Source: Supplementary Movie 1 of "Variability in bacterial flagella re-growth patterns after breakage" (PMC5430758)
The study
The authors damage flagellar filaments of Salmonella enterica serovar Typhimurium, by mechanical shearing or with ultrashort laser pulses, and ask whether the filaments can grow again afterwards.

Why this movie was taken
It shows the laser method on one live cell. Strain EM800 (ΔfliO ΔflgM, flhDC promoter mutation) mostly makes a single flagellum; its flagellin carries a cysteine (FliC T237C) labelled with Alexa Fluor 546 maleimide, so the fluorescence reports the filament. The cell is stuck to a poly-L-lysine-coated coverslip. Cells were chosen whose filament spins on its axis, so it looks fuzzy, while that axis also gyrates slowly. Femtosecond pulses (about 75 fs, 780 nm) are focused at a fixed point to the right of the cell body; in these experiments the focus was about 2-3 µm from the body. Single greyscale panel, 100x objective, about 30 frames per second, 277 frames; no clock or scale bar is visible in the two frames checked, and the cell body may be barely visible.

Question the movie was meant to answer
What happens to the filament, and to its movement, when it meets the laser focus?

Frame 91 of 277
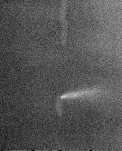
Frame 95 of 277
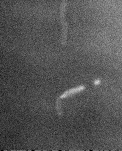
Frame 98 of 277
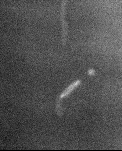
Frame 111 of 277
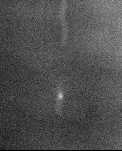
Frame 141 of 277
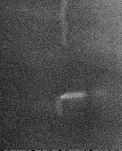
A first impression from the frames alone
The filament goes dark in a band but stays joined and rigid for a full gyration cycle. Seen: the label is continuous at frame 91. By frame 95 it is missing over a band, yet the tip segment keeps its distance from the base and its lag of a few degrees at 95-98. It is back in line at 141-142, after a whole cycle. Established: bleaching a dye need not break the protein polymer it is attached to. Inference: the first exposure destroyed dye but left a filament able to carry bending and drag loads, so loss of fluorescence in this assay is not proof of cutting. A dark gap scored from one frame would date the cut about 1.8 s too early.

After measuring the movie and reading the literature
Laser bleaches the flagellum before cutting it
In the one filament filmed, the first pass through the laser focus darkened a short stretch but the tip kept moving with the rest, and the filament came apart only on the next pass about 1.7 seconds later, as the authors' own movie legend says.

What cannot be tested comes first: nothing in this movie images the protein inside the dark band, and there is only one filament, one bleaching pass and one cutting pass, with no other movie. Within that limit, the first reader is right.

Label is continuous until frame 92, then vanishes over two or three frames in a band about 30 pixels from the cell. The band's brightness relative to the stump drops from about 1.0 in the focused intact filament to 0.1-0.2. The band is about 0.7 µm long by the paper's stated filament length, but the figure's scale bar would make it about 1.2 µm.

The tip still behaves as part of the filament. In 8 of 8 frames, 94-101, it keeps its distance from the base while moving 26 pixels around an arc with the stump. It trails by about 4 degrees, no more than the fully labelled filament at the same angles. The tip then leaves focus and is not followed from 104 to 138. In 4 of 4 frames, 141-144, it is back in line. A free piece would not do this. One measurement leans the other way: the lag rises to 7 and 11 degrees at 102-103, just as focus is lost, so some weakening is possible and 'rigid' is too strong.

The filament comes apart on its next crossing of the same place. Joining is shown to frame 144; frames 145-146 are ambiguous; by 147-149 the lag is 10, 12 and 22 degrees, against an intact maximum of 6. The jump of the tip at 145 and the speed of the stump at 145-146 are no greater than in the intact filament, and I do not use them. A whole-field focus change at 149-152 also makes later drift poor evidence. Reading the gap as the cut would be about 52 frames, 1.7 seconds, too early.

This is already published. The supplementary legend says the filament on its first crossing 'is not cut but the fluorophores near the focal spot photobleach', and that the second pass cuts it. The authors identified breakage by faster gyration, often with a drifting fragment, so the caution does not by itself undermine their 62 filaments. Figure 3 leaves out the bleached stage. Similar bleaching without cutting is used on microtubules, and a bleaching control appears in Z-disc surgery. What I add is only the lag and timing for one filament. Its slightly shorter cycle after bleaching (about 50 against 62 frames) is a single comparison and carries little weight.

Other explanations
(1) Cut at frame 93 with a free piece nearby: <2%. Main evidence against is co-rotation over 26 px at constant radius. The diffusion estimate for chance return (17% to 1% for assumed D 0.1-0.8 µm2/s) is weaker support: it depends on assumed D and would rise if the Fig. 3 scale bar is right. (2) Bleaching plus partial weakening on pass one: ~20%, as an addition to the best explanation. For: raised lag at 102-103 and a shorter following cycle. Against: lag not raised at matched angles in 93-101. Not excluded. (3) Gap from part of the filament leaving focus: ~2%. The gap keeps its radius on both passes and the intact filament in focus at the same angles has none (ratio 0.95-1.16 v 0.07-0.21). (4) Display or codec artefact: <1%; no repeated frames, gap moves with the filament.

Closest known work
Nearest, opened: PMC5430758 (source): the same event, same movie, stated in words; left as new are only the lag, radius and 1.7 s timing. PMC11969655 (passages opened): moving microtubules bleached in bands by a stationary pulsed laser; same idea, different polymer and purpose. PMC6403391 (passages opened): FRAP used 'to exclude photobleaching as a nanosurgery artifact' in Z-disc ablation; same caution, different system. PMC4686982 (abstract only): flagellar precession; not about bleaching.

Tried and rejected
Free fragment: rejected by co-rotation. Focus gap: rejected by matched-angle control. My earlier use of the tip jump and faster stump at 144-146 as signs of cutting is withdrawn: intact frames show steps as large. Gyration period from autocorrelation: ~57 frames before, ~51 between passes, ~18 after; the last is weak (r ~0.17) and defocused, so it only agrees in direction with the authors. Tip fits at 104-140 and after 149 not used. Three of five searches were mostly off topic; no independent report for flagella was found.

